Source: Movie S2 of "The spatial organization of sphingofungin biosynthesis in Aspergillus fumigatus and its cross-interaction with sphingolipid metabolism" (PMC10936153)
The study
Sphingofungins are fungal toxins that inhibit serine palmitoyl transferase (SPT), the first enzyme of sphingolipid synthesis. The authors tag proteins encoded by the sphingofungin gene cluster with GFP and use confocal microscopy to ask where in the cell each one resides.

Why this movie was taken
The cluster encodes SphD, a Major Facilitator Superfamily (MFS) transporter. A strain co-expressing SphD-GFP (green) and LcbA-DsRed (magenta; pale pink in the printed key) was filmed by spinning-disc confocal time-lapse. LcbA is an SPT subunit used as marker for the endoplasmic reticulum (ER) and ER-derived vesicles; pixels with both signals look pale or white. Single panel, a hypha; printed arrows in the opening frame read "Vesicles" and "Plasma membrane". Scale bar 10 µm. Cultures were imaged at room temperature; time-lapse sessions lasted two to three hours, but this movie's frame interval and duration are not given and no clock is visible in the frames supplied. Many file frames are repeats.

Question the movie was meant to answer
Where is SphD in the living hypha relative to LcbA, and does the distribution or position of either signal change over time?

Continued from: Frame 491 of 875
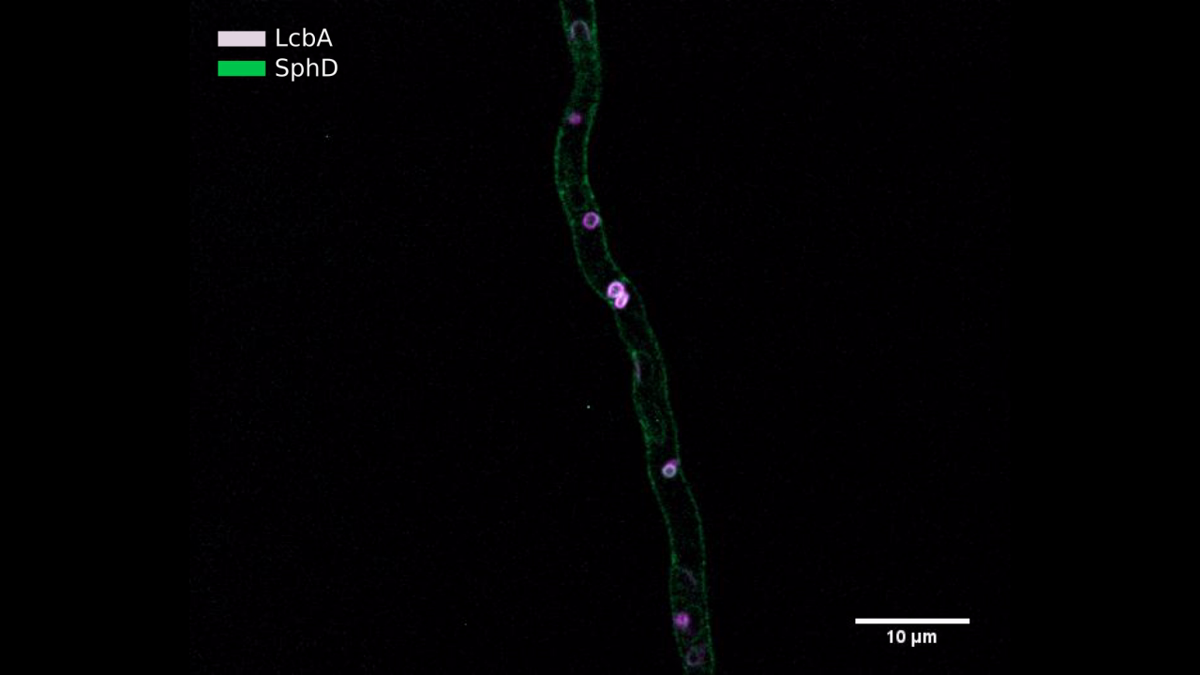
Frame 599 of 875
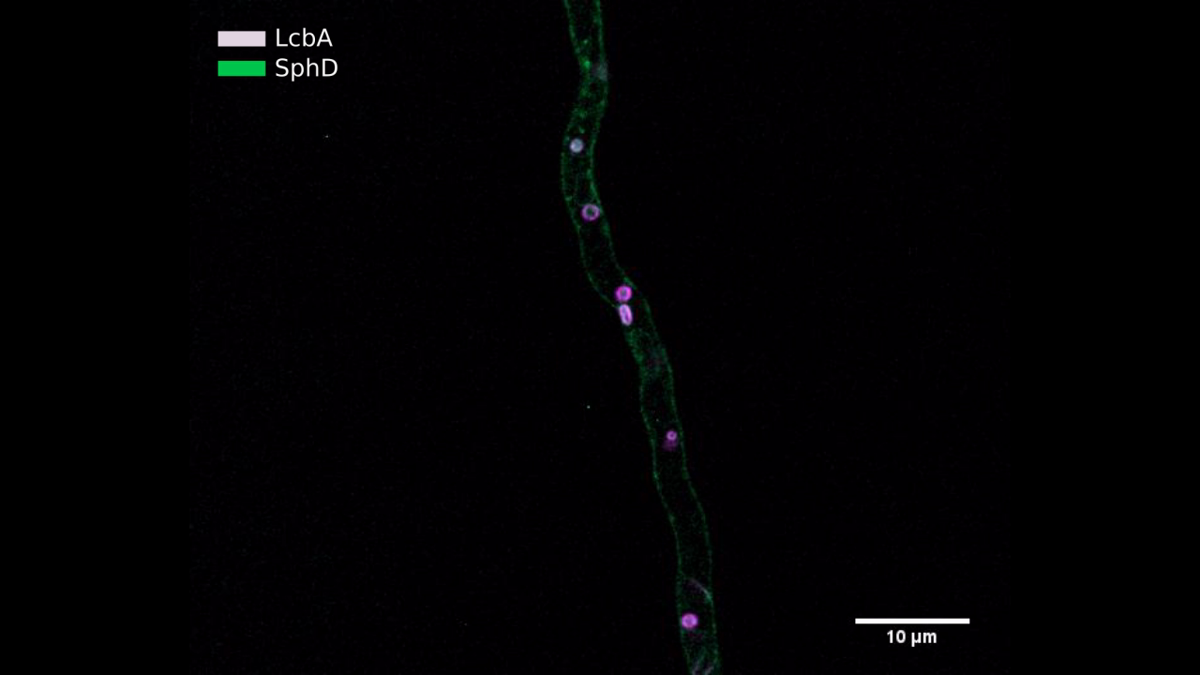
The labelled pair pulls apart again instead of merging. The upper ring stays put while its partner, which has turned from a tilted oval into a narrow capsule, slides about 1 µm down the tube and opens a narrow dark gap before midway. Their earlier overlap was therefore contact or projection, not fusion. The capsule more likely reflects rotation of a flattened or elongated compartment to an edge-on view than remodelling.

Other compartments converge: the tethered lower cluster runs about 2.5 µm upward early, then stops, while the top body advances about 2 µm downward, and the second advances and retreats. A larger, faint ring with both signals, perhaps perinuclear ER, follows from the upper end by about 3 µm. Such independent runs fit motor transport with anchoring, although local flow remains possible.

A bright SphD compartment with little detectable LcbA enters from above and advances about 2 µm; later only smaller puncta remain. It may have fragmented or left focus. The top body becomes richer in SphD relative to LcbA, but no transfer is visible. SphD still lines the surface without detectable LcbA.

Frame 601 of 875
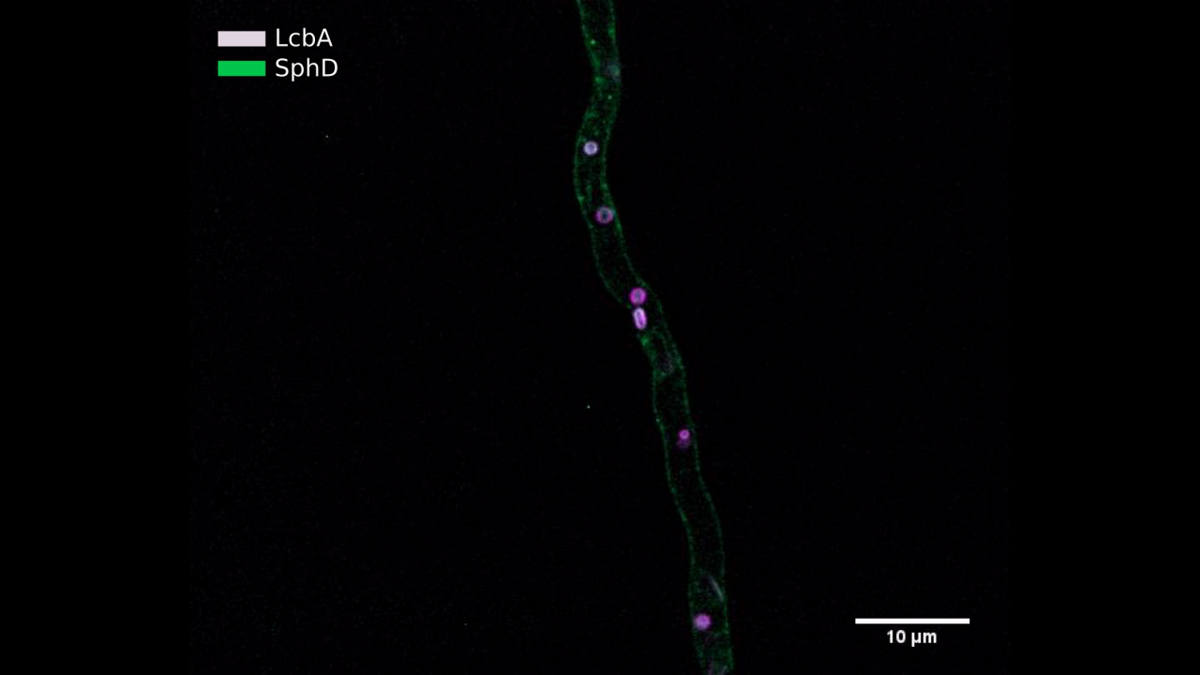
The hypha jumps sideways as a unit by about 1.1 µm, much like the earlier jump, so this is displacement of the sample or stage rather than intracellular transport. Both SphD-lined flanks and all the LcbA bodies move together, and relative to the cell surface the compartments shift by only a few tenths of a micrometre at most.

The labelled pair keeps its narrow gap, and the lower partner remains a capsule with two parallel LcbA-rich walls, so the separation and elongated profile persist through the jump. The top body changes from a pale, filled disc to a clearer ring, while the lowest body loses its dark centre. These opposite changes suggest a slightly different optical section, so the top body's recent SphD enrichment may have been partly a focus effect.

Below the pair, diffuse SphD resolves into curved outlines, probably nuclear-envelope, vacuolar or other internal membranes newly in focus. SphD still lines the surface without detectable LcbA, and no delivery is visible.

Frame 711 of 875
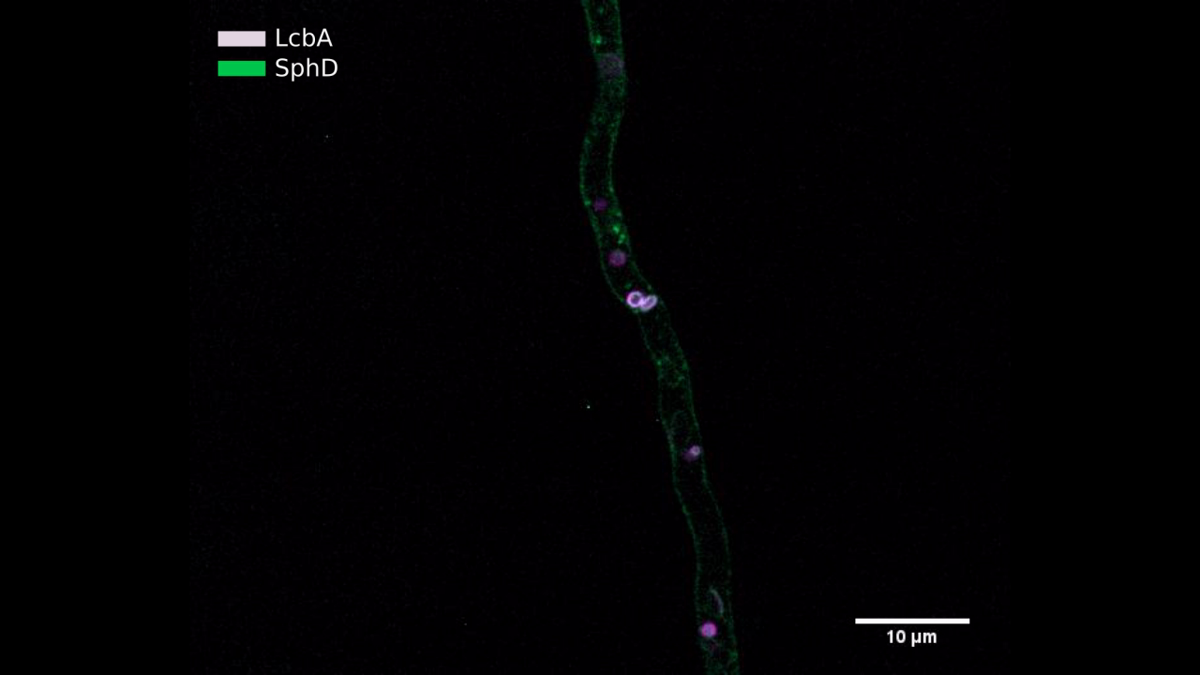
The labelled pair of LcbA compartments comes back together, so the gap was a loose spell in a lasting association. The gap lasts through the first part of the interval and contact returns before midway. The partner then swings from end-on to side-by-side with the upper body, its capsule profile becoming a tilted oval, while the upper ring hardly travels. The partner blurs behind the ring during the swing, but two rims are distinct again at the end. This pivoting is probably due to a tether or confinement in the bend, and it supports rotation over remodelling as the reason for the capsule shape.

The bodies above keep converging on the pair. The top one advances about 4–5 µm, mostly early with a pause midway, and the second about 3 µm, mostly later. Their different timing again fits individual transport with anchoring better than uniform flow. Both blur, and the second briefly regains a ring, consistent with moving in depth.

Bright SphD puncta appear between them late on, with little detectable LcbA; they may have arrived from out of focus. SphD still lines the surface without detectable LcbA, and no delivery is visible.

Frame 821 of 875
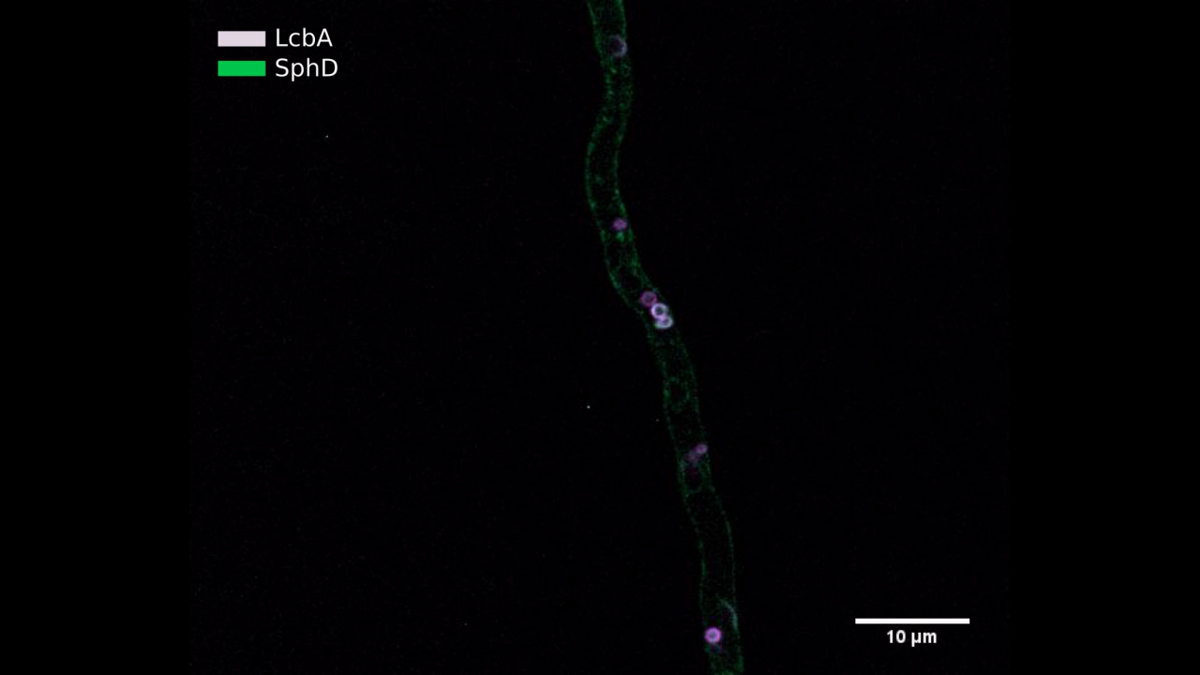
The LcbA compartments now gather into a chain of three. Very early, the second body jumps about 1.5–2 µm toward the pair in one abrupt step, then stays as a clear ring just short of it. It creeps the rest of the way and makes contact after midway, blurring as it does so. The pair shifts only about 1 µm, much of it the whole hypha sliding lengthwise, and turns from side-by-side to end-to-end. Three outlines remain, so there is contact but no visible fusion. The bend may simply hold them together; tethering is also possible.

The top body advances 1–2 µm, while a larger, faint ring beyond it moves 2–3 µm the opposite way early and then stays, again arguing against uniform flow. The lower cluster barely moves, and the lowest body regains its dark centre, probably through focus.

The bright SphD puncta disperse in the first third. A rounded outline then shows in the bend, at first with an LcbA-bearing arc and later mainly with SphD; it could be perinuclear ER or a vacuole. SphD still lines the surface without detectable LcbA; no delivery is visible.

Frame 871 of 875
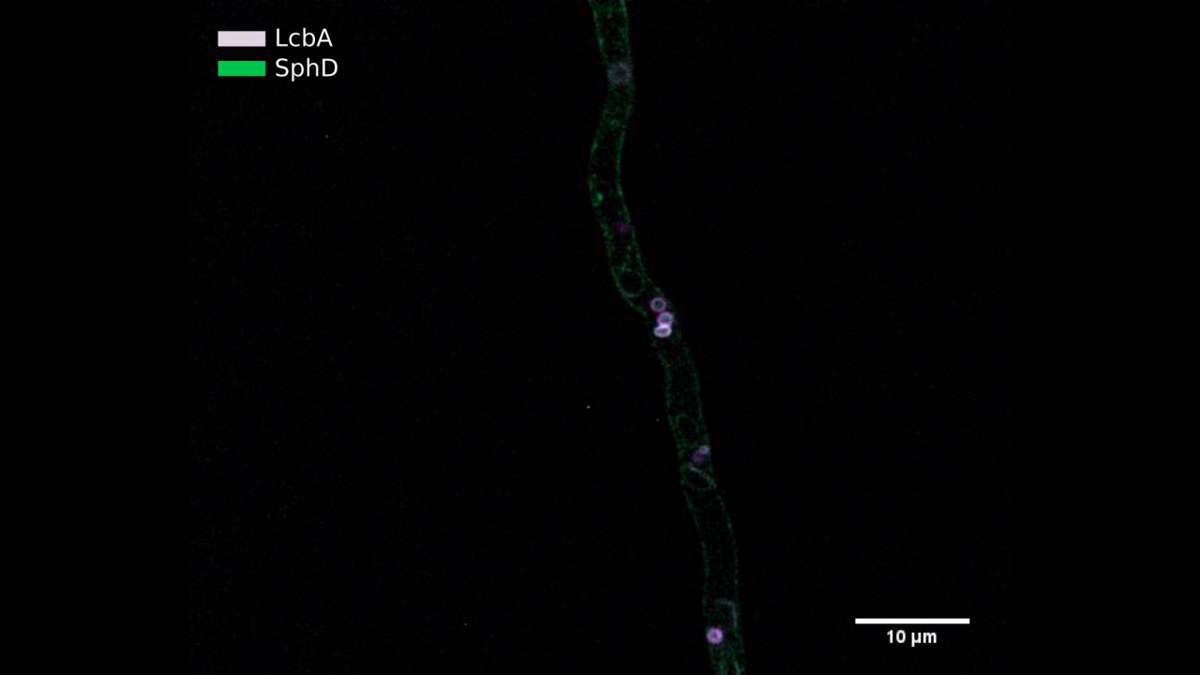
The LcbA bodies remain gathered in the bend as a chain of three separate compartments. The chain moves less than 1 µm down the tube and straightens, while its last member narrows to a capsule and reopens to an oval, again fitting rotation. Three rims persist, so there is still no visible fusion. The middle body briefly looks SphD-poor, then regains signal, and the newcomer's rim grows paler. Focus and orientation can cause such changes, so differing SphD signals cannot show whether the touching bodies exchange membrane.

The large ring farther up creeps about 2.5 µm toward the chain, reversing its earlier retreat, while the body between them barely travels and fades, probably out of focus. Rounded SphD outlines sharpen beside the chain and lower cluster; the one by the lower cluster also bears LcbA, so perinuclear ER and vacuoles are both possible. Crowding by them could help hold the bodies in place.

SphD still lines both flanks without detectable LcbA. Thus SphD occupies a lasting surface pool and changing internal membranes, some shared with LcbA, but no delivery between them is visible.

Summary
SphD occupies two places in this hypha: a lasting plasma-membrane pool, where it could export sphingofungin, and changing internal membranes. LcbA concentrates in round bodies 1–2 µm across, several carrying SphD, and more faintly on larger curved membranes. With no clock, times are frame numbers.

At frame 1, SphD lines both flanks and forms bright internal patches; by about frame 269 most patches have given way to weaker puncta and outlines. LcbA bodies show clearer rings as saturation eases, suggesting membranes around lumens. The two uppermost bodies touch at 87–97 and part again. Bodies make short steps by frame 149, and upper compartments travel about 5 µm together before frame 239. Later motion is less uniform: bodies pause, rotate and move in opposite directions. The labelled pair parts briefly at 195–199 and again by 541, rejoins by about 649 and is met by a third body by about 791; three rims remain at 871. Sideways jumps at frames 269 and 601 move the whole hypha, so they are not intracellular transport; it also slides slowly, so lengthwise shifts under about 1 µm over a long interval mean little. Surface SphD dims about fivefold from frame 1 to 821.

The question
The movie answers partly. It clearly places SphD at the cell surface without detectable LcbA (frames 1, 149, 269), and this pool persists, fainter, to frame 871. Some surface spots stay put for hundreds of frames while organelles pass. SphD also overlaps with LcbA on several internal bodies, as pale rims at 149, 601 and 871 show, though saturation and limited resolution leave the exact membrane uncertain, and some SphD membranes show little LcbA. Positions do change: compare 149 with 269, and 601 with 871. Changes in the SphD-to-LcbA balance are less certain: the lowest body loses about half its relative SphD signal by frame 121 and regains much of it by 871, which fits focus or saturation better than permanent loss. No frame shows SphD passing from an LcbA body to the surface.

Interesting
First, LcbA forms compact rings rather than an obvious ER network. Similar rings occur in the study's SphH and SphA movies, so they do not depend on SphD-GFP. The SphH movie also labels larger LcbA-bearing rings as perinuclear ER, which the faint curved membranes here resemble. The compact bodies could be ER whorls, possibly caused by tagging or expression level, or vacuole-like or lipid-droplet-associated compartments. I am confident of the rings, but not of their identity. Native-level tagging, a second ER marker, a nuclear marker, vacuole and lipid dyes, and correlative electron microscopy would test this.

Second, LcbA bodies touch for long periods, part and touch again without visible fusion, while others move independently. This could reflect tethering plus motor transport, or crowding and local flow. I am moderately confident of lasting contact, but unsure of the cause. Volumetric imaging, photoactivation of one body, and microtubule or actin inhibitors would help separate these.

Third, rounded SphD outlines sharpen late (frames 821–871) as the surface signal dims. In *A. nidulans*, GFP-tagged transporters are found mainly at the plasma membrane and in vacuoles, the latter after endocytosis (PMC7432044), so retrieval is possible. But GFP and DsRed both dim severalfold in the SphH movie too, so bleaching could explain much of the fading, and LcbA on some outlines points to perinuclear ER instead. A vacuole dye, FM4-64, photoconvertible SphD, endocytosis mutants and bleaching controls would test it.

